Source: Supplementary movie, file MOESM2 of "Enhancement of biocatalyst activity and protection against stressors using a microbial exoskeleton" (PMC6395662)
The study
The authors coat Escherichia coli, used as whole-cell biocatalysts, with alternating layers of a positively charged polymer (PDADMAC) and silica, up to ten times. They test how the coating affects enzyme activity, membrane permeability and the response to stresses such as drying, freezing, heat, osmotic shock, lysozyme and protozoa.

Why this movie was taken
It belongs to the protozoa test. Bacteria were incubated with a commercial mix of Amoeba, Paramecium, Chilomonas, Stentor, Euglena and Volvox. By its caption this file shows coated bacteria; a companion file shows E. coli with protozoa, presumably uncoated. The match rests on caption and file order only. The number of layers is not given. Single panel, grey and green overlaid. The channels are not explained; the study used GFP-expressing E. coli in places, so green may be GFP, but this is not stated for the movie, and other green signal cannot be excluded. 457 frames; frame interval and microscope not given. Scale bar 50 µm.

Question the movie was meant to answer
What happens to the bacteria, and how do the protozoa behave, when the two are together?

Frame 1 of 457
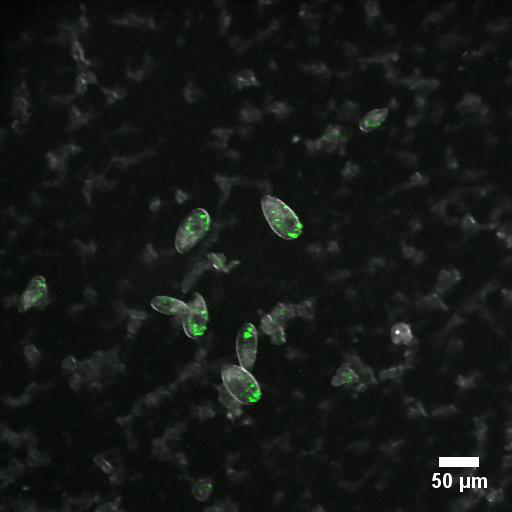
The system pairs a grazer with its prey: free-swimming protozoa share the field with *E. coli* that, by the caption, carry shells of PDADMAC and silica. The grazers are probably ciliates, judging from their smooth, stiff oval outline. The larger ones are about 60–75 µm long, small for many *Paramecium*, and the smaller ones about 40–55 µm; cilia and mouths are not resolved, so I leave the genus open. In ciliates generally, cilia sweep bacteria into an oral groove, the cell packs them into food vacuoles, and these circulate while they are acidified, digested and emptied. The experiment asks whether a mineral coat interrupts this sequence, at capture, at ingestion or at digestion.

Irregular clumps lie between the protozoa, plausibly bacteria stuck together by polymer and silica, though debris is possible: few carry signal, and single bacteria are not resolved. Most protozoa hold discrete fluorescent bodies, often crowded toward one end, and these contain nearly all of the bright signal, as expected of food vacuoles loaded with GFP bacteria. If so, feeding began before filming. In the companion movie, grazers of similar size hold almost none while roughly 240 bright particles lie free around them, which argues against plain autofluorescence. That contrast is the reverse of what a protective coat predicts, so which movie shows coated cells is uncertain. Two pairs of protozoa touch or overlap, and one frame cannot separate chance contact from conjugation.

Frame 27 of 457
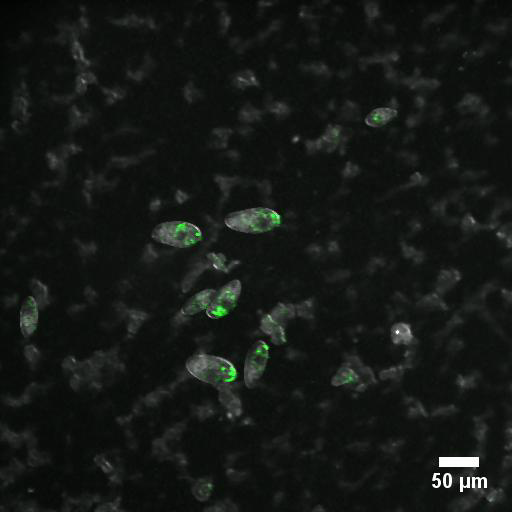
The protozoa swim slowly along curved paths beside clumps that stay put. They turn in opposite senses while the clumps hold position, so they are propelling themselves, probably by cilia, rather than drifting. All shift by less than a body length over these 26 frames, the fastest by about 40 µm; without a frame interval I cannot give a speed.

In the clearest cells, the end crowded with fluorescent bodies trails. If they swim forward, the presumed food vacuoles are gathered at the rear, as in *Paramecium*, where new vacuoles travel posteriorly. The bodies rearrange as the cells turn, probably partly from rolling, and signal just outside the rear may be channel lag rather than egestion.

The lower pair slides past each other and separates, which favours chance contact over conjugation; the other pair still overlaps. No capture is visible, and clump-associated signal persists.

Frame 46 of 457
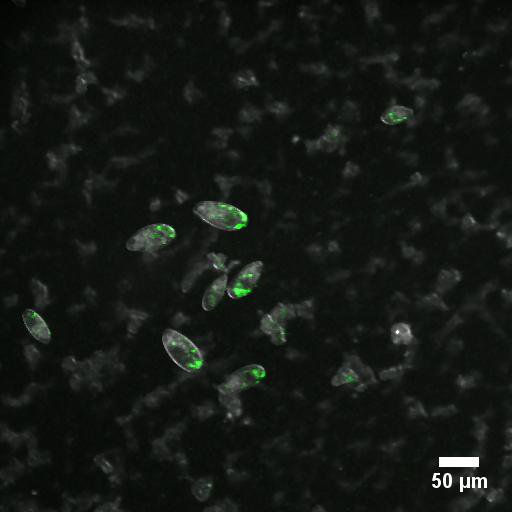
The protozoa keep swimming, and one has brought its front end to a stationary clump. This lower cell nosed in pale end first, then its green-loaded rear swung around while the front stayed beside or over the clump. It may be browsing on attached bacteria; ciliates often slow or hold against surfaces while their oral cilia gather food. It could equally be blocked, turning, or passing at another depth. The clump does not visibly shrink, and no green body enters the cell from it, so this is an encounter rather than demonstrated feeding.

The large cells advance about 30–45 µm, again with the green-rich end trailing, strengthening the case for rear-gathered food vacuoles. Green bodies surround dark round spaces in some rears, possibly unlabelled food vacuoles or contractile vacuoles.

The remaining pair stops overlapping, at most touching near one tip, which argues against conjugation here too. Green stays bright inside the cells, so neither its loss nor egestion is evident.

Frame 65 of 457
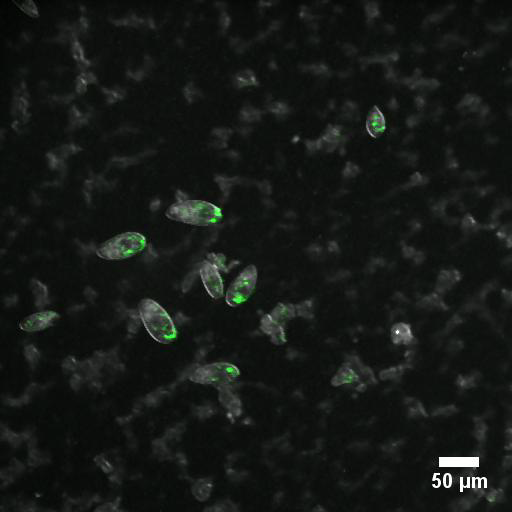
The protozoa now show three behaviours: the larger ones cruise, two smaller ones turn almost on the spot, and the small isolated one backs up while turning. Three large cells advance about 30–45 µm, pale end first. The far-left cell swings through roughly 75° with little net travel, and ciliates generally steer in this way by beating their cilia unequally on different sides, which keeps a grazer in a local patch.

The isolated cell had been moving with its pointed, pale end ahead; it now slips about 25 µm with its fluorescent, rounded end leading while its front swings about 65°. Ciliary reversal would do this, and no obstacle is seen at its front.

The lower cell passes its clump and moves on, leaving it in place and not visibly smaller, which weakens my browsing suggestion. In the central pair, the smaller cell pivots around its pale end, which stays against another clump: local grazing or obstruction. Its neighbour slips about 10–15 µm toward its fluorescent end, perhaps brief reversal or a push; the two now have a gap between them.

Fluorescent bodies still fill the rears, with no clear uptake, fading or egestion. If they are vacuoles of GFP bacteria, digestion is not visible over this stretch.

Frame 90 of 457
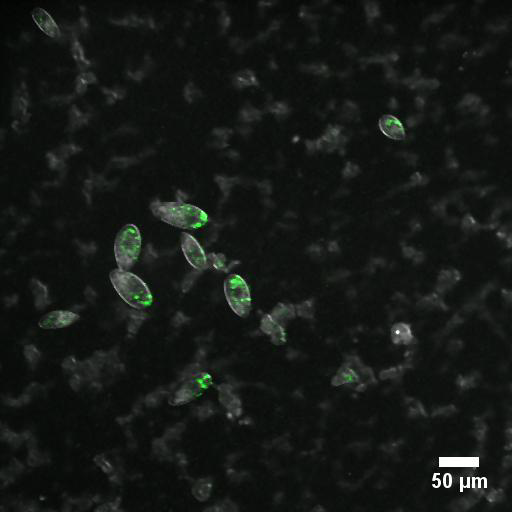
The protozoa switch between travel and turning in place, so the behaviour is not fixed by size: two larger cells now pivot while the small central one moves off. That small cell slides about 40 µm past its clump, which stays put and keeps its signal; local grazing there is unproven. Its neighbour swings roughly 130° with little net travel.

The small isolated cell keeps slipping rounded end first, another 20 µm or so, while spinning through about 230° in the opposite sense. Backing and turning together fit a long ciliary reversal with uneven beating, like the early steps of the avoiding reaction of *Paramecium* without a restart.

One large cell swims about 50 µm, pale end first, while another pivots, until their pale ends meet. Conjugating ciliates also join near the front, but this contact is new and could be a collision; it needs to persist. The upper cell advances only about 15 µm, its tip now at a clump, perhaps obstructed or probing. A further small grazer, about 45 µm long and weakly fluorescent, swims fully into view at the upper left.

Fluorescent bodies remain bright in the cells, with no resolved ingestion, digestion or egestion.

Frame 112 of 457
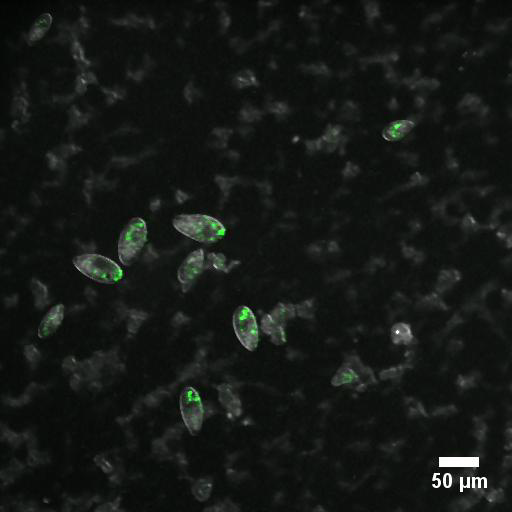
The contact between the two left-hand cells was a passing collision rather than conjugation. Mating ciliates stay joined along their oral sides, whereas here one partner slides past and swims about 50 µm, pale end first, leaving its vacuole-rich rear near the other's pale end.

The upper cell, whose tip had reached a clump, now backs away about 25 µm, fluorescent end leading, while the clump stays put. This resembles the avoiding reaction of *Paramecium*, in which touch at the front triggers calcium entry and ciliary reversal. The retreat is gradual, however, and neither cilia nor a forward restart is seen. It favours obstruction or probing over feeding.

The small central cell reacts to a touch as well: its front runs against the flank of that upper cell, and within a few frames it backs off about 15 µm. Reversal after frontal contact is a good explanation, though the larger cell moving against it could also push it.

Two other large cells continue pale end first, one coming alongside a clump. The far-left cell reverses its turning sense, consistent with adjustable ciliary steering.

Fluorescent bodies persist in the grazers and labelled clumps remain, so uptake, digestion and egestion are still not demonstrated.

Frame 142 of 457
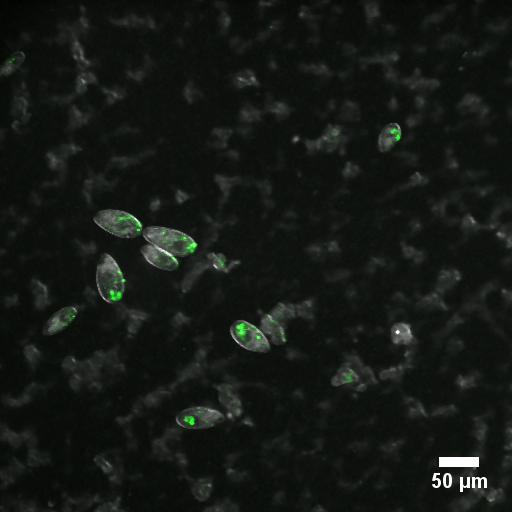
One grazer restarts after its retreat while another begins one, so reversal, turning and forward swimming recur across the group. The upper cell that had backed from a clump swings about 40°, then runs about 40 µm pale end first, completing a sequence like the avoiding reaction, although it ends on almost its old heading. The large cell below it starts to back around the middle of the interval, slipping about 26 µm fluorescent end first while its front swings about 65°. Nothing is seen at its front, so the reversal may be spontaneous, as also occurs in *Paramecium* (PMC10206458).

The small isolated cell turns about 200° and the far-left cell roughly 160°, both with little net travel; asymmetric ciliary beating would produce this. Two lower cells swing their pale ends toward neighbouring clumps, one reaching contact or overlap, but neither clump visibly shrinks.

The small central cell leaves its clump and lines up beside its larger neighbour, pale ends pointing the same way. This resembles ciliate conjugation more than the earlier collisions did, yet the cells differ in size and contact is brief, so crowding remains likely.

Fluorescent bodies stay rear-gathered and bright. One spot just outside a turning cell, on the side its rear has swung away from, fits channel lag better than egestion. Uptake and digestion remain undemonstrated.

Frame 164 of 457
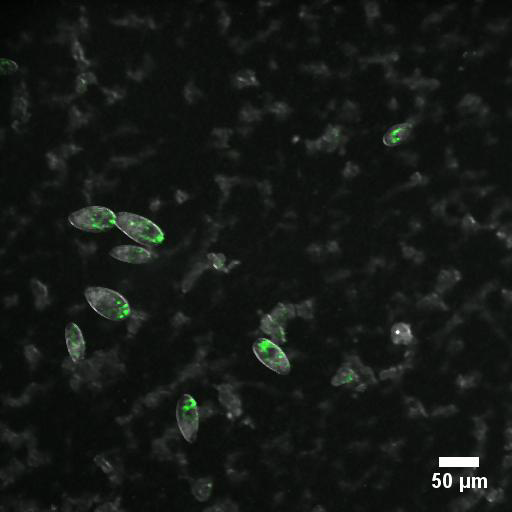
The grazers break off their contacts, and one continues a retreat and then turns, like the avoiding reaction of *Paramecium*. The large cell below the central group, already backing, slips another 27 µm with its fluorescent end leading, about 50 µm in all, then slows and swings its pale end about 50° aside. Sustained ciliary reversal probably drives this, but no forward restart is seen and no obstacle is evident at its front, so the trigger may be spontaneous.

The upper three cells all advance about 30–40 µm, pale ends first. The small partner peels its front away from its larger neighbour, which argues against conjugation; the larger cell's front now touches the rear of the cell ahead, probably from crowding.

Another grazer slides past its clump, and the lowest pivots about 85° away from its own while slipping back about 13 µm, perhaps a smaller reversal after touching it. Both clumps remain intact, weakening the case for grazing there. Fluorescent bodies reposition as cells turn but stay bright, so ingestion, digestion and egestion remain unresolved.

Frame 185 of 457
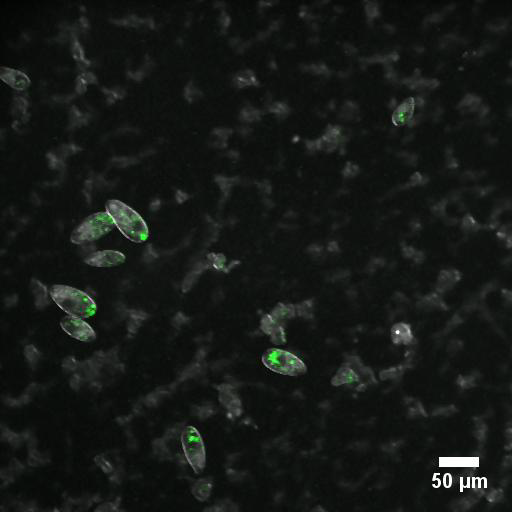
The grazers mostly resume forward swimming, and one appears to complete the avoiding sequence left unfinished earlier. The large cell below the central group, which had backed up and turned, now runs about 40 µm pale end first until its front reaches a clump. Its turns have nearly cancelled, leaving it within about 10–15° of its heading before the retreat, so the sequence did little to redirect it. Reversal, turning and restart are what ciliary beating produces in *Paramecium* as membrane calcium entry begins and subsides; calcium itself is not measured here.

On its way this cell meets the smaller left-hand cell, which slips back about 15 µm, swings about 50° and ends roughly parallel alongside. A passive push or its own brief reversal could explain this; it is too brief to suggest conjugation. Above, one cell slides its front flank against its neighbour's pivoting rear, an arrangement unlike mating, while the small partner moves off about 30 µm.

The lowest cell advances nearly 40 µm toward a small clump; another clears its clump, leaving it intact. Fluorescent bodies remain bright and largely rearward, so neither uptake nor digestion is resolved.

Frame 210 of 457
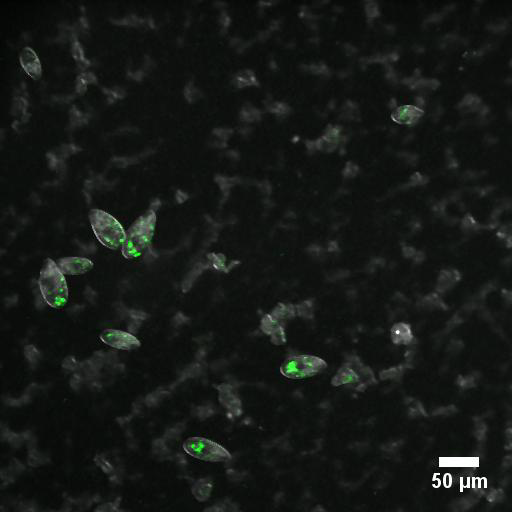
Two grazers in the upper left now back up as they turn, while others make short forward runs. Both cells of that pair slip about 20 µm fluorescent end first and swing about 70–75° in the same sense. The right-hand one starts first, its rear presses against its neighbour, and the neighbour then follows; they end in a V, rears touching and fronts apart. Ciliary reversal in the first cell, with pushing or a second reversal in its partner, explains this better than conjugation, in which ciliates join at their oral sides.

The small former partner swims about 35 µm, pale end first, until its front meets a larger grazer, perhaps a fresh collision. The other small cell leaves that larger grazer and travels about 50 µm; its apparently trailing signal suggests the two had faced opposite ways, a further point against conjugation.

The lowest cell turns roughly 60° away from the small clump it was approaching, leaving it intact, as in steering away with little or no reversal. Fluorescent bodies shift within the rears, probably through rolling or cytoplasmic streaming, but uptake, digestion and egestion remain unseen.

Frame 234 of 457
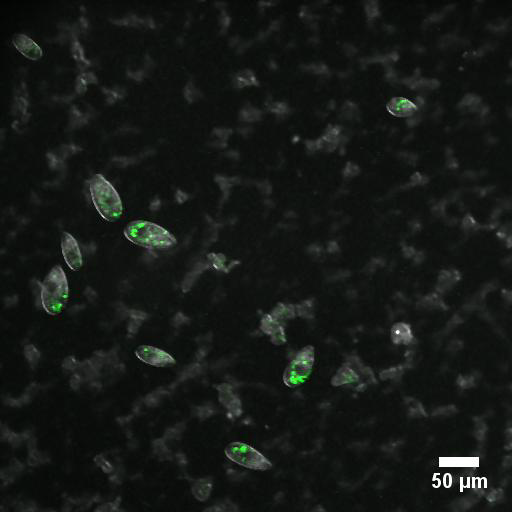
The grazers disperse from their contacts, supporting collision over conjugation. In the upper left V-shaped pair, one cell swims about 40 µm away, pale end first, which follows its own retreat with a forward restart, and its neighbour swings roughly 75° almost on the spot. Since that turn continues after a gap opens, the neighbour's own asymmetric ciliary beating is more likely than pushing to drive it.

The small former partner, whose front had met the front of a larger grazer, pivots about 70°, slides alongside and separates. The larger cell begins to slip back, fluorescent end first, while they still touch, covering about 15 µm. Reversal triggered by frontal contact is a good candidate, though a passive push is possible at first; in *Paramecium* most such contacts only deflect the cell (PMC10206458).

Two other grazers run about 50 µm, vacuole-rich ends trailing, so forward swimming with rear-gathered presumed vacuoles still holds. The cell beside the labelled clump turns about 50° away without visibly removing any of it.

Fluorescent bodies shift as cells turn but stay bright. If they contain GFP bacteria, neither loss of fluorescence nor egestion is evident, which by itself does not show that the coat resists digestion.

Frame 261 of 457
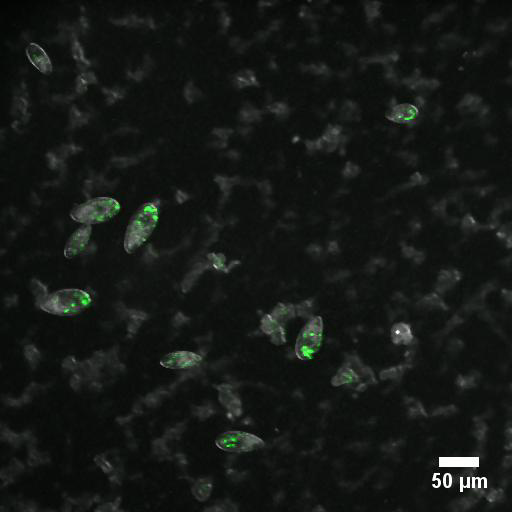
The grazers spend this interval mainly reorienting, and two of them are retreating. The left-hand large cell, touched at its front earlier, keeps slipping back about 20 µm, fluorescent end first, while its front swings through roughly 105°. Retreat followed by a large turn after frontal contact is close to the avoiding reaction of *Paramecium*; a restart is not yet seen. The lowest grazer also backs about 20 µm, while its front swings one way and then the other. It again needs no visible obstacle, so some reversals may be spontaneous, as in *Paramecium*.

The isolated small cell and the weakly fluorescent small cell near the upper left corner each turn about 180°, in opposite senses and with little net travel. The two large cells that had dispersed also turn oppositely, roughly 80–100°; their rears nearly touch midway, then separate. Unequal ciliary beating explains this better than a shared flow.

Two others run forward about 30–35 µm, one alongside the labelled clump, which stays intact. The small former partner turns until one end meets a large grazer, probably a chance encounter.

In one runner, the fluorescent bodies fade and reappear as streaks, which fits rolling through focus better than digestion or egestion.

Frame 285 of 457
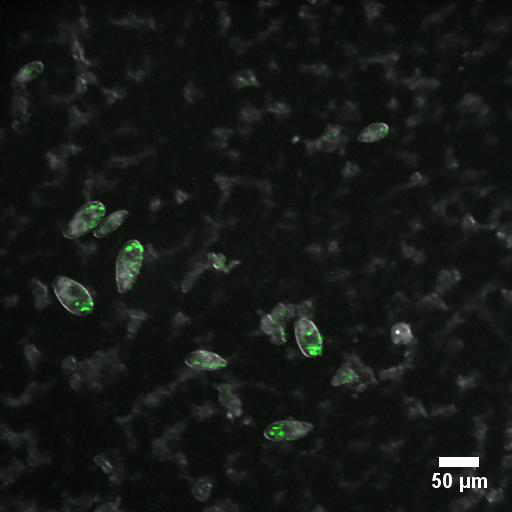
The lowest grazer follows its earlier retreat with a forward restart, so reversal, reorientation and renewed swimming form a further sequence resembling the avoiding reaction. It turns only about 20–30°, then runs steadily for roughly 60 µm, pale end first. Its cilia have probably returned to their normal beat direction; with no obstacle seen, the trigger remains unknown.

Two other grazers swim about 45–50 µm with vacuole-rich ends trailing, one nearing a clump. The small former partner slips about 45 µm past the larger grazer it had met. Their outlines overlap partway, suggesting passage at different depths, and the quick separation argues against conjugation.

The lower-left grazer swings its front about 50° away from a clump, while the grazer beside the labelled clump turns about 40° toward it. Both clumps stay intact, so this is steering without demonstrated grazing. Fluorescent bodies rearrange but remain bright, leaving uptake, digestion and egestion unresolved.

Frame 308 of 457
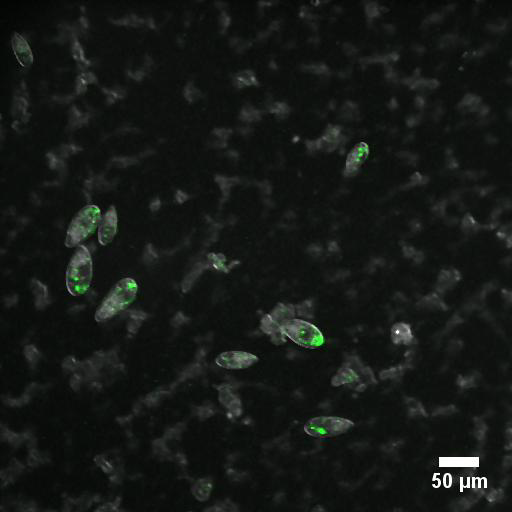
One grazer now brings its front end into contact with the labelled clump, the best opportunity for feeding so far. It first stays beside the clump, slips back about 10 µm, then swings about 45° in all until its pale end overlaps one side. Oral cilia could be drawing in bacteria there, but the clump stays put and no material visibly enters. The clump's signal is partly covered and flickers, so its weakening is not evidence of removal.

Elsewhere cruising continues: the lowest grazer runs about 50 µm and a large left-hand one about 45 µm, pale ends first. Another turns about 50° and advances about 30 µm, restarting after its long retreat, until it meets its neighbour's pale end at an angle; that neighbour has swung one way and back. This new contact is probably a collision, since conjugation would require lasting oral-side attachment.

The isolated small cell travels about 35 µm until its front lies over a small clump without signal. Its fluorescent bodies become distinct before it gets there, so rolling or focus explains this better than uptake. Digestion and egestion remain unseen.

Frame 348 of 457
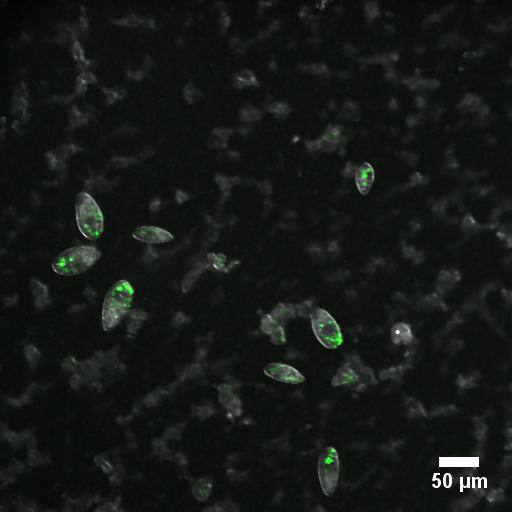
The grazer that had reached the labelled clump now backs off, weakening the feeding interpretation. It withdraws about 30 µm, fluorescent end leading, while its front swings one way, then back until it nears another part of the clump. Ciliary reversal followed by uneven beating would produce this, as in an avoiding reaction or repeated probing. The clump stays intact and its signal is visible where the cell had covered it, so no removal is evident.

In the left-hand group, the upper grazer backs about 15 µm, then pivots over 120°, and its neighbour turns late by about 60°. Their pale ends come apart, again favouring collision over conjugation; the smaller cell beside them turns and leaves, travelling about 55 µm. The grazer below them runs forward and then backs about 20 µm.

The lowest grazer turns about 100°, then runs pale end first, ending about 55 µm away: steering with little or no reversal.

The isolated grazer swings its front off the small clump and moves on, leaving it unchanged. Faint signal shows again in a larger clump nearby, as it did at the start, so this is flicker or focus rather than egestion. Fluorescent bodies inside the grazers persist.

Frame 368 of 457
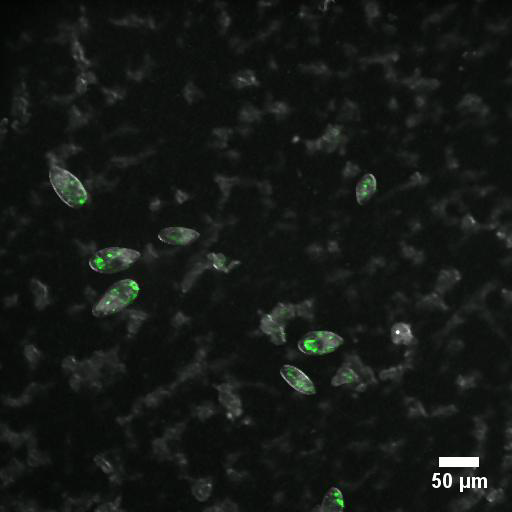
The grazer that had backed off the labelled clump now retreats again and swings away from it, a further part of an avoiding reaction. It slips another 20 µm or so, fluorescent end leading, while its pale end sweeps through roughly 100–110°, until it faces away from the clump. Ciliary reversal with unequal beating would do this, but no forward restart is seen yet. The clump remains intact, so probing or obstruction fits better than feeding.

Two left-hand grazers run about 45 µm, vacuole-rich ends trailing, and diverge, confirming that their contact was passing. For the upper one, which had backed and pivoted, this is the forward restart; its front nears a clump. The third slips back only about 7 µm, then pivots about 30° late, turning its front away from its own clump. The lowest swims pale end first partly out of view.

The faint signal in the clump near the isolated grazer has faded again without contact, favouring flicker or focus over egestion. Fluorescent bodies stay bright and mainly rearward in the large grazers; uptake and digestion remain undemonstrated.

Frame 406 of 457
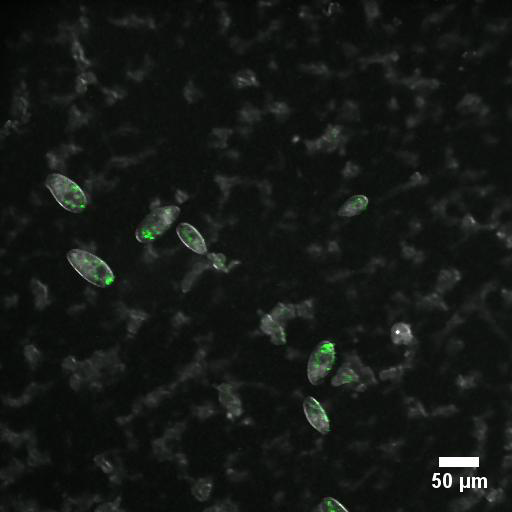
The grazer that had been turning away from a green-bearing clump does not make a clean forward restart, so its avoiding sequence stays incomplete. It keeps pivoting, about 110° in all, and creeps roughly 20 µm pale end first until its front brushes the edge of a green-bearing clump. It then slips back slightly and swings past. Weak ciliary reversal plus uneven beating could explain this, as could obstruction, and the clump stays intact.

The small central grazer turns about 50° and brings one tip against another clump late in the interval. Its internal green sharpens before contact, so rolling or focus explains it better than uptake.

A large neighbour runs about 70 µm pale end first, faster toward the end. Another pivots first, then swims about 50 µm away, so reorientation precedes travel. The upper-left cell, its front near a clump, swings one way and back with little progress.

Green bodies remain bright, with no visible ingestion, digestion or egestion.

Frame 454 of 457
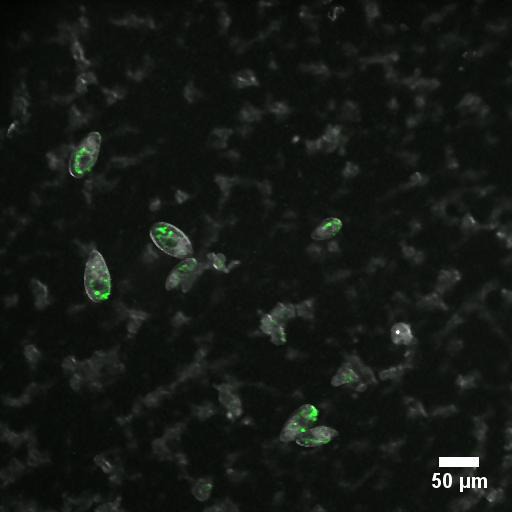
Travel, turning and retreat continue nearly to the end, without demonstrated feeding. The large grazer beside the labelled clump swims about 80 µm away, pale end first, at last a clean forward run, leaving the clump intact. Its front meets a smaller cell, which then slips back about 15–20 µm and swings broadly until the two form a V; a push or reversal after collision fits better than brief, angled conjugation.

The small central grazer turns off its clump, then runs about 40 µm, pale end first. Its larger neighbour swings one way, then more than 100° back, until its front touches that cell's rear. The upper-left grazer pivots about 70° before running about 50 µm. The one below edges forward, then slips back about 35 µm while turning, probably through ciliary reversal. The isolated small grazer swims about 40 µm without meeting a clump.

Fluorescent bodies persist inside the grazers, and clumps remain in place. Bacteria may have been eaten before filming, but this movie resolves neither uptake nor digestion nor egestion, so it cannot show whether the coat protects them.

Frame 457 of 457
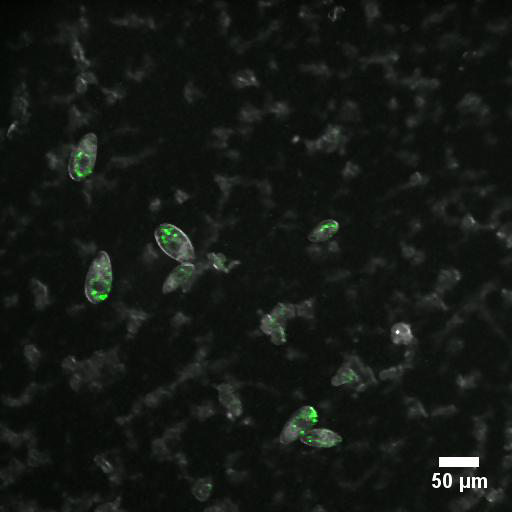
The grazers keep swimming and steering through the last few frames, with no new feeding step visible. The small central grazer advances about 6 µm pale end first, and its larger neighbour follows by a similar distance with its front still against that cell's rear. Front-to-rear contact with both cells moving is following or crowding rather than conjugation, in which ciliates join along their oral sides.

In the lower pair, the smaller cell slides about 6 µm and swings roughly 15–20°, opening the V while its partner barely moves. This supports a passing collision. The upper-left grazer slips about 5 µm green-rich end first while turning slightly, perhaps the start of a ciliary reversal, though the movie stops too soon to tell.

Clumps stay put, and green bodies remain bright inside the grazers. The movie therefore ends with active protozoa carrying probable food vacuoles, but with the fate of the coated bacteria unresolved.

